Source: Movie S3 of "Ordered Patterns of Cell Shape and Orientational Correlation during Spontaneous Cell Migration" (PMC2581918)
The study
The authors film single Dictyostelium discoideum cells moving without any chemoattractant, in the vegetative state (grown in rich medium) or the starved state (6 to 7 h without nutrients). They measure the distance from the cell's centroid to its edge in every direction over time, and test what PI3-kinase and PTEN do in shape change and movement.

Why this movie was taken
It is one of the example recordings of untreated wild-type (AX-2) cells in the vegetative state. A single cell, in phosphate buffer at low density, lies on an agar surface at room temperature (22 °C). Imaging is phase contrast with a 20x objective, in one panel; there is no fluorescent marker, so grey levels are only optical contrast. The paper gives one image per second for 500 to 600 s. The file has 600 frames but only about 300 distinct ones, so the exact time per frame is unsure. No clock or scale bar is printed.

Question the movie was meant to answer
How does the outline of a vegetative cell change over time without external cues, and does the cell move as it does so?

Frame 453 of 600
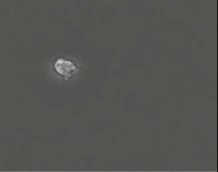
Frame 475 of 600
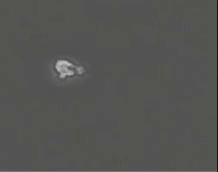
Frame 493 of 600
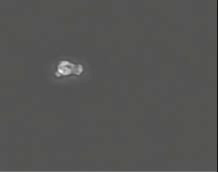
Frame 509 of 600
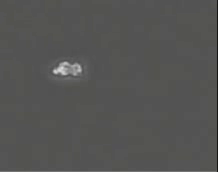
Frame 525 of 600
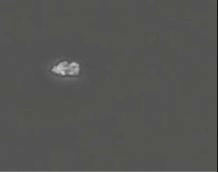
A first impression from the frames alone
A persistent small knob seems to travel about a quarter turn around the cell edge and ends opposite the dominant pseudopod. Seen: a point on the lower margin (428-445) becomes a stub (453-462), then sits progressively farther along the margin (475, 479), at the rear corner (493-496), and finally at the pole opposite the pseudopod (509-525). The pseudopod keeps roughly the same direction, so their separation grows from about a right angle to nearly opposite. The notes treat this in pieces, as losing rival, remnant and renewed protrusion, and never as one structure moving sideways. Inference: it may be a laterally travelling membrane protrusion or curvature wave, or one of two sites that repel each other until they are antipodal. Dragging by cortical flow away from the new front is also possible. Lateral movement without absorption would differ from simple competition, in which the losing site is withdrawn in place.

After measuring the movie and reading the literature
Small knob slides around an amoeba's edge rearward
In one amoeba that stayed almost in place, one small surface knob slid about 100 degrees around the cell edge, past both the camera frame and the cell interior, until it sat opposite the main pseudopod and merged into that end.

This is one event in one cell, and no comparable knob appeared in five other movies. The tests that would name its cause, with actin, myosin or surface markers, cannot be run on this movie.

A vegetative Dictyostelium cell on agar keeps changing its outline while hardly moving. Late in the movie a pseudopod grows out to the right. Around then a small point on the lower margin becomes a knob. The first reader thought that it travels along the edge and ends opposite the pseudopod. The pixels agree.

The knob is one continuous object: its tip moves about 0.3 px per frame, never more than 1.8 px, and every intermediate position is visible. It rests near 290 deg until about frame 445, then moves at a near-constant 1.85 deg per frame to about 190 deg by frame 504, and is absorbed after about 527. The pseudopod turns by only about 10 deg, so the angle between them grows from 71 to 172 deg.

Simple explanations do poorly. The knob is not fixed to the ground while the body passes: it moves about 16 px left while the left body edge stays within 3 px. Stretching of the outline predicts a nearly unchanged angle, and the outline's axis turns about 30 deg the other way. The interior turns only 8-14 deg. These two rotation measures disagree in sign, so the cell's own rotation is loosely known, but neither approaches 100 deg. Some interior material drifts left, so local shear may contribute.

The best inference is a rearward-travelling surface bump formed while a new front takes over. Cortical drag and self-propagation cannot be told apart. Mutual repulsion of two sites would also give an antipodal end; it is neither needed nor shown. Most edge bumps here do otherwise: 16 of 17 long-lived ridges in this cell did not travel.

The source paper reports laterally propagating pseudopodia and front-to-rear branches in starved cells, which it explains by adhesion; Fig. S5 plots a similar ridge, and Fig. 3B a vegetative cell whose whole pattern rotates. The adhesion reading does not fit this knob. The nearest paper, PMC3305346, shows rearward curvature bumps that move over the ground only when cells are not adherent; detached cells also show rearward surface waves. What is left as new is one discrete knob sliding in the image frame on a nearly stationary vegetative cell plated to adhere. How firmly it was attached is unknown; loose attachment would make the event ordinary.

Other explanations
1) Knob stuck to the substrate while the body passes (the source paper's reading of similar branches): about 5%. Against: the tip moves about 16 px left in the image while the left body edge stays within 3 px. Stage drift cannot be checked, but it would have moved that edge too.
2) Whole-cell rotation: about 5%. Against: interior 8-14 deg, outline axis about 30 deg the opposite way, versus about 100 deg for the knob. For: the two rotation measures disagree, so it is not excluded to the last degree.
3) Two structures, stub lost and bead formed: about 5%. Against: no jump, visible throughout.
4) Passive body reshaping: about 8%, lowered after a check. For: some interior drift left. Against: the affine outline model predicts 276-285 deg versus 190 observed. Non-affine local shear is not excluded.
5) Two mutually repelling sites that settle antipodally: about 12%. For: separation reaches 172 deg and levels off. Against: rearward transport gives the same end point; the knob is absorbed and does not become a second front. One event cannot separate these.

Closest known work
PMC3305346 (passages opened), Driscoll 2012, the nearest: high-curvature bumps travel front to back; about 35 um/min in non-adherent cells, stationary relative to the surface at the sides of adherent cells (10.9 um/min in the cell frame). Same: a protrusion travelling front to rear. Left as new: one discrete knob on a vegetative cell plated to adhere, moving in the image frame while the body hardly translocates, ending opposite the pseudopod (1 event).
PMC12849310 (passages opened): detached cells show rearward surface waves and actin flow at about 0.35 um/s, while surface beads do not move. Same: lab-frame surface bumps. Differs: detached cells, no single knob followed to an antipodal end.
PMC2581918 (source, opened): laterally propagating pseudopodia and rearward branches, the latter explained by adhesion.
PMC2920832, PMC7465517, PMC7877599 (abstract openings only): ordered pseudopod formation and memory; no sideways sliding seen in those openings.

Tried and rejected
First mask (threshold 12) swallowed the phase halo and gave noisy angles; replaced. The first S1 segmentation failed after about frame 100; redone on a crop. Template matching of the knob lagged behind the mask tip (57.5 versus about 52 at frame 505), so the mask track is used. Matching my Amp map to Fig. 2B cell 3 to fix the time scale failed by eye, with or without a 90-degree shift. My autocorrelation does show a trough near lag 210-240 frames. Detector hits in S6 and S11 were inspected and not counted.

